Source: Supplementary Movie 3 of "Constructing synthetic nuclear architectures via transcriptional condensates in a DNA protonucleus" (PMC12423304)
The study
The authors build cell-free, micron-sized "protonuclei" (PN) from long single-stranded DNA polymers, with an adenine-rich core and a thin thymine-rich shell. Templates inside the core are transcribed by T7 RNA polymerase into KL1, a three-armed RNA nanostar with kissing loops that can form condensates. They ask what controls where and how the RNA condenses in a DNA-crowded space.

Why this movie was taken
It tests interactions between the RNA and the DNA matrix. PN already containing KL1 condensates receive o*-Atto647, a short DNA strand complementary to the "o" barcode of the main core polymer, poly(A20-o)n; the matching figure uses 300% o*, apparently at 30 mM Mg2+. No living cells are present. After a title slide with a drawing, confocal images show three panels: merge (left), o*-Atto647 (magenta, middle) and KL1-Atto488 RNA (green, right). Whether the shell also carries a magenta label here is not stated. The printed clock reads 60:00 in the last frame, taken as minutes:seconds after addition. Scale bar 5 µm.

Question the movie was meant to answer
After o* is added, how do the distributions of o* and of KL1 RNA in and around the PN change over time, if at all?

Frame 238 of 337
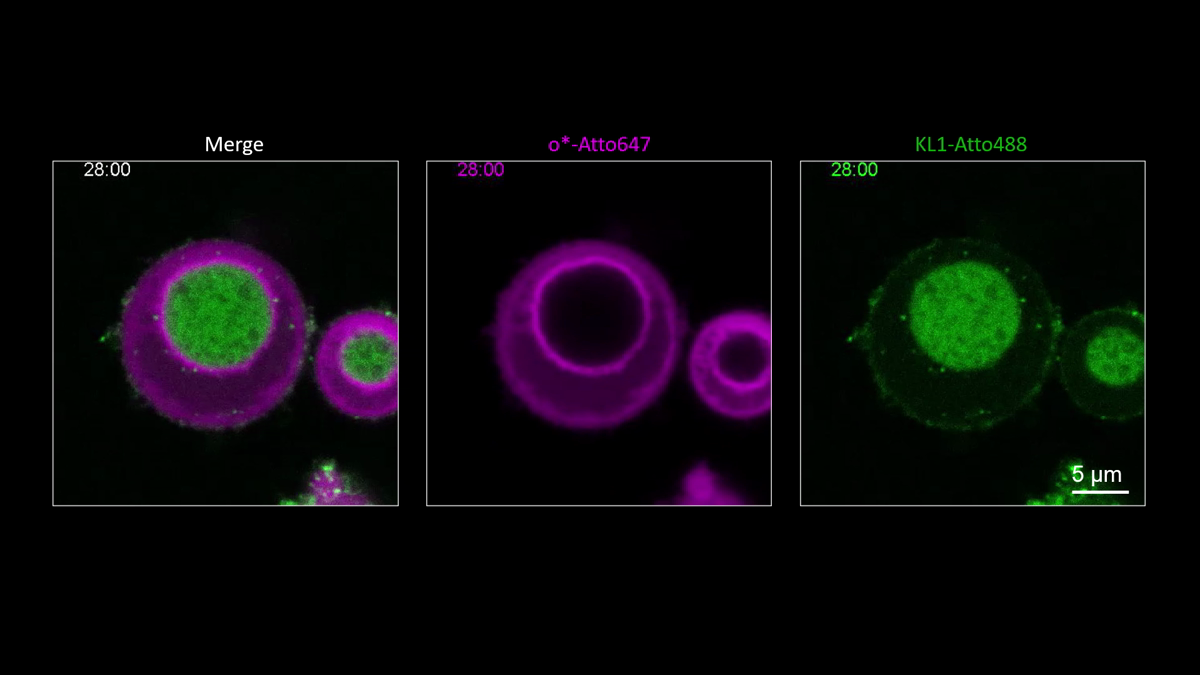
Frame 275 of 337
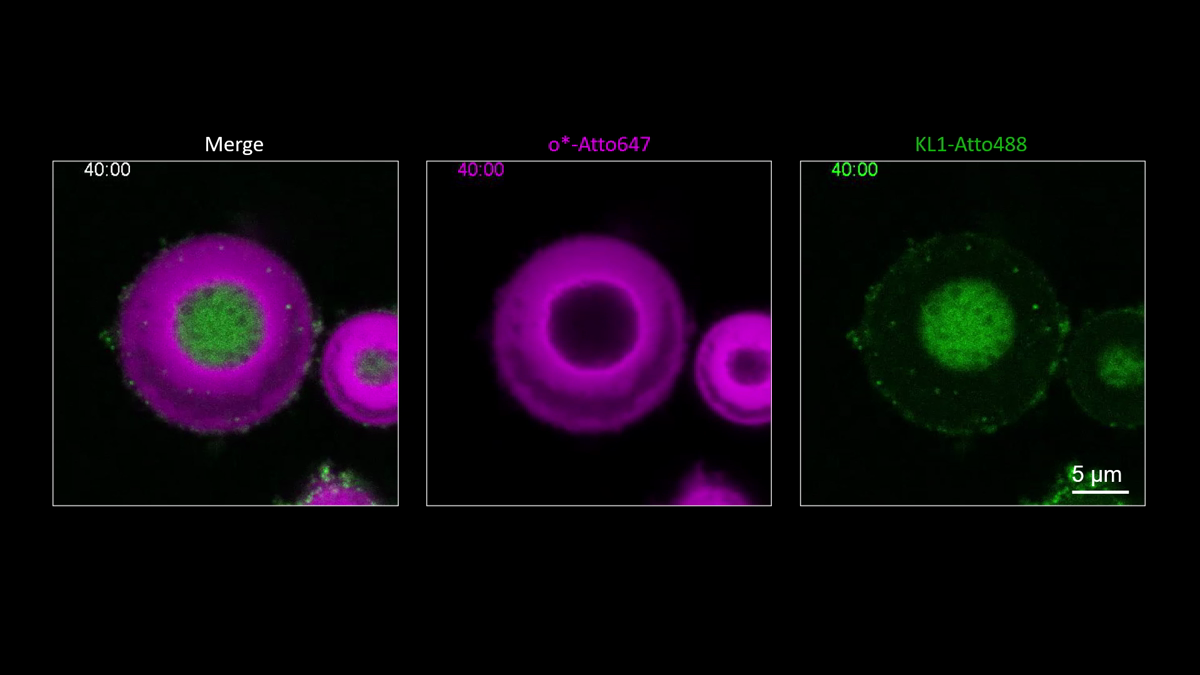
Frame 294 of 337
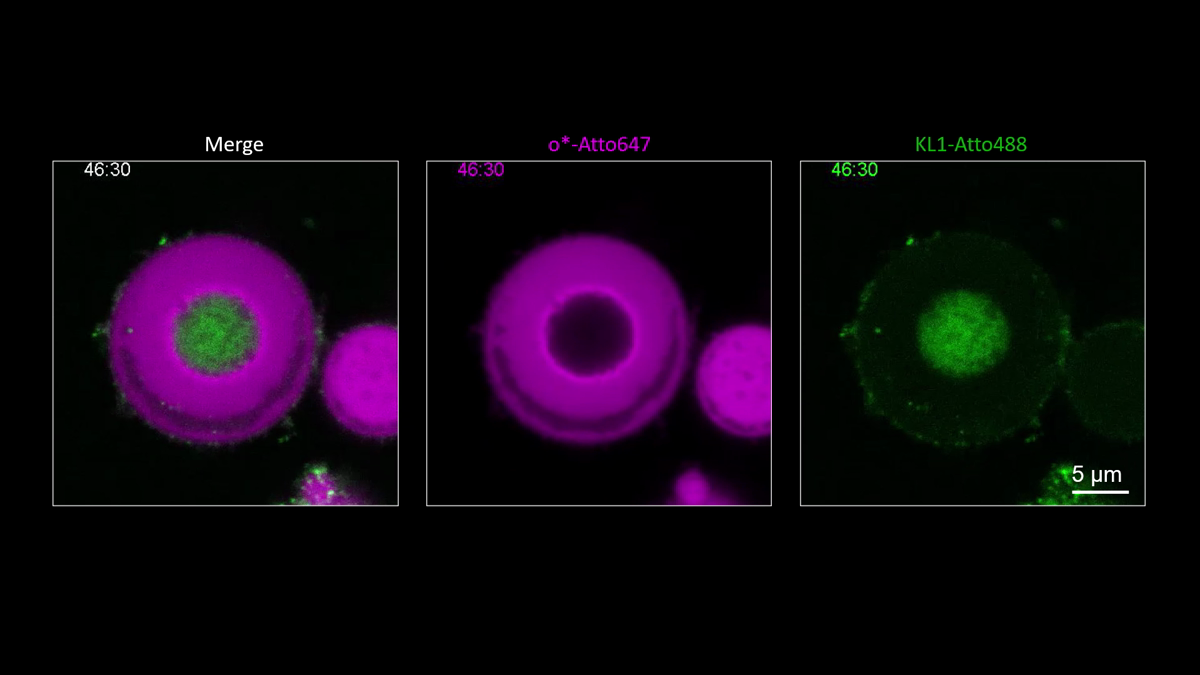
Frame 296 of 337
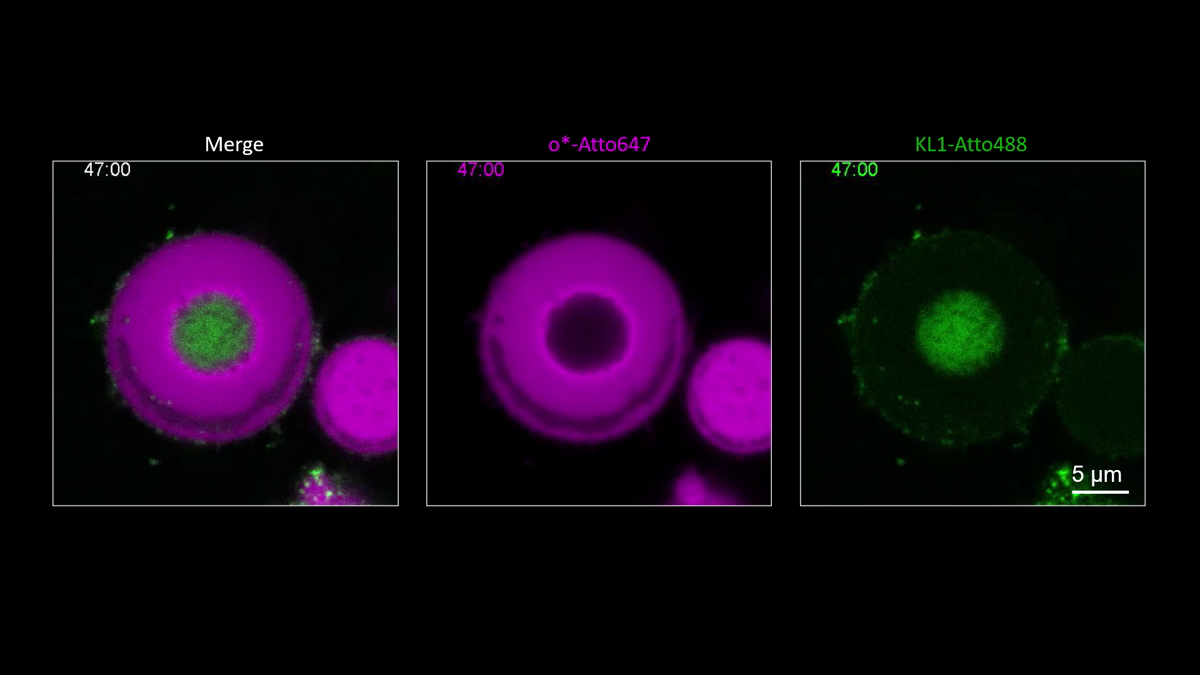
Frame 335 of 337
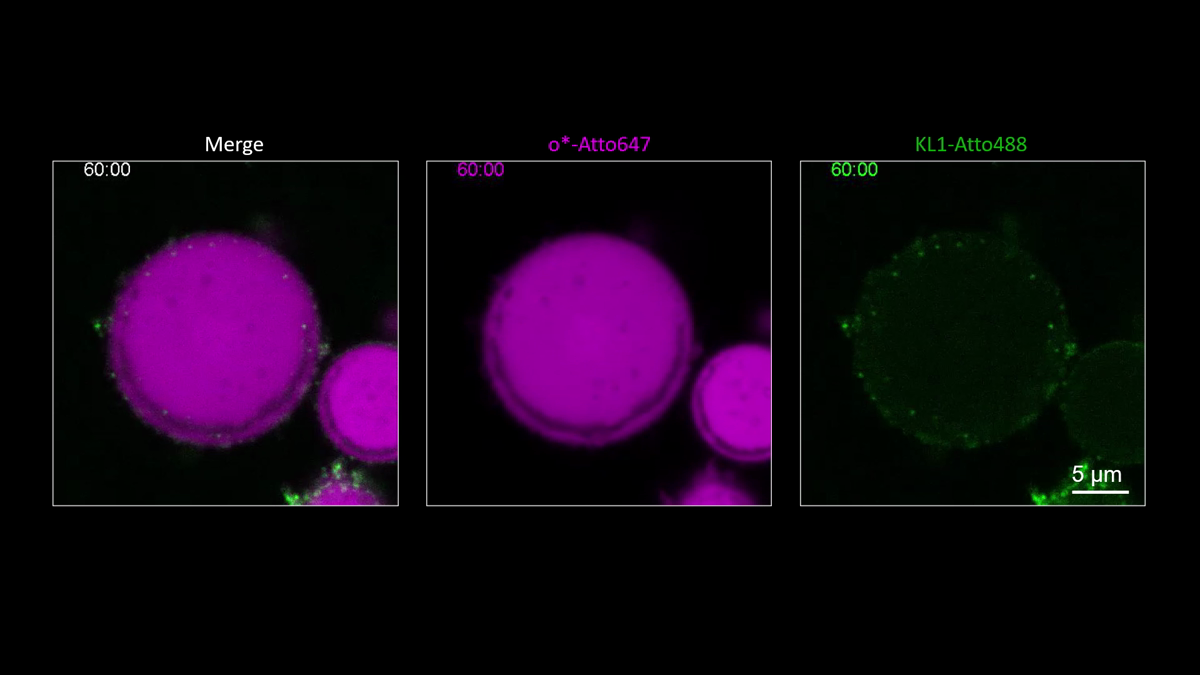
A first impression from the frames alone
The freed DNA forms a gel with its own edge, which looks scalloped against the shell and never fully merges with it. Frames: from about 28:00 the o*-bright material around the core has its own outer boundary. The dim crescent narrows to a band but is still there at 60:00, after the core is gone. The boundary looks uneven or wavy in places (about frames 275-325), and the smaller protonucleus shows bands on the same side. Known: freely soluble chains should fill the accessible lumen, while entangled or crosslinked gels keep a boundary, and gels swelling under constraint can crease or buckle. Inference: the polymer leaves as a cohesive swelling network, and the scallops may be creases or patches of uneven release. The authors' drawing shows uniform filling, so a lasting boundary is unexplained.

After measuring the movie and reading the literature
Swollen DNA stops short of its shell
When a short DNA strand loosens a dense RNA–DNA core, the freed DNA swells to about four times the core's volume and, within the hour filmed, leaves a paler band along one side of the capsule wall in both capsules that could be measured.

What could not be tested comes first: there is no polyA label apart from o*, no z-stack, no FRAP across the band, and the movie stops at 60 min. Cause and material state are inferred.

A protonucleus is a DNA capsule. Here RNA has pulled its polyA filling into a compact, off-centre core. Adding o* makes the polymer partly double-stranded, and the core erodes. The paper says the freed polymer then occupies the entire space. The reader noticed that it does not quite do so.

In 2 of 2 measurable capsules the o*-bright material has its own outer edge, and a dimmer band remains at 60 min. The neighbour is the better case: its core is almost gone by 46.5 min, and its gel edge then stays 1.40–1.43 µm inside the rim. The large capsule is weaker. Its gap narrows in every window until 56 min, and is flat, at 1.04 µm, only for the last four. Its edge first blurs, from 0.65 to 0.93 µm, then sharpens to 0.56.

The scallops fail. The gel edge keeps no pattern, although the same test finds one on the shell. The single stable notch faces a shell bump that was there before the front arrived. That suggests an obstacle, not a crease.

Finite swelling is the best account. Core to final mass is about fourfold in volume in 2 of 2 capsules, assuming spheres. The same group reports about fourfold in related RNA-free condensates. The large capsule meanwhile grew from 8.0 to about 9.6 µm radius, so fourfold need not fill it. Capsules hybridised before condensation show no band, though they were imaged at 18 h. 'Gel' goes too far, since such invaded material becomes dynamic by FRAP.

Two results speak against a lasting boundary: the large capsule's late narrowing, and Supplementary Fig. 11, where capsules 24 h after o* look filled, with at most a faint line near some rims. That experiment used 100 mM Mg2+ and other capsules, so it is not decisive, but 'never fully merges' cannot be kept. Slow filling over hours remains a serious rival.

The band is visible in Fig. 4a (1 of 1 assessable capsule at 80%, 3 of 3 at 300%), 4c and 4d, but I found no description of it. It is a real, repeated, unremarked feature of the first hour, largely explained by known swelling. It qualifies the paper's wording, not its conclusion. Deciding tests: independent polyA label, z-stacks, 24 h imaging at 30 mM Mg2+, and FRAP across the edge.

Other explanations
1) Slow filling or mixing, unfinished at 60 min (about 25%; may combine with the favoured reading). For: large-PN gap still narrowing until 56 min; no off-centre crescent at 24 h; edge widened at 30–42 min. Against: edge sharpens afterwards; neighbour steady for about 12 min.
2) Lasting coexistence of dense dsDNA with a dilute or RNA-enriched rim (about 10%). For: late sharpening; late green about 24 near the wall against 16 in the gel. Against: that green layer was there at 28–32 min; hybridisation raises polyA solubility; 24 h image.
3) A shell-bound layer holding the gel off by repulsion (about 3% alone). Against: the band is one-sided.
4) Focus, projection, compression or clipping (about 2%). Against: repeated over many images, in 2 of 2 PN and separate stills; shell edge width steady; below clipping. Tilted sections are not excluded without z.
5) Band filled with unlabelled polymer: unlikely with 300% o*, untested.
6) Scallops as creases: test came out negative.

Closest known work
PMC12373509, Ballistic diffusion fronts in biomolecular condensates (opened; same group) is nearest. Same: invader strand, polyA-barcode core, polyT shell, sharp bright front, about fourfold swelling, arrested-to-dynamic change by FRAP. Left as new: a one-sided band left when the same swelling starts from an RNA-compacted, off-centre core inside a larger capsule, with its time course in 2 PN. I found no such band in the passages read.
PMC12423304 (source, opened): shows the band, does not describe it.
PMC9270428, metabolic DNA protocells (opened): same core–shell chemistry, liquid interior; no refilling of a vacated lumen in the passages read.
PMC7912653 and PMC6318656 (not opened, abstracts): strand-driven swelling of DNA gels; no enclosing shell mentioned.
PMC11733949 (not opened, abstract): destabilised condensates can swell as well as shrink; other materials.

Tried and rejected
Scallop persistence with mirrored null: negative for the gel, positive for the shell. A first scallop test gave spurious edge jumps and was replaced. Focus loss: shell edge steady. Saturation not reached. RNA-only rim: timing does not fit. First neighbour fit failed at frame 263; its clipped core area was replaced by an arc fit. The large PN's four-minute plateau is no longer used as main evidence, because earlier windows were all narrowing. Persistence beyond an hour was dropped after opening Supplementary Fig. 11. Searches for a leftover lumen beside swollen DNA found nothing closer.

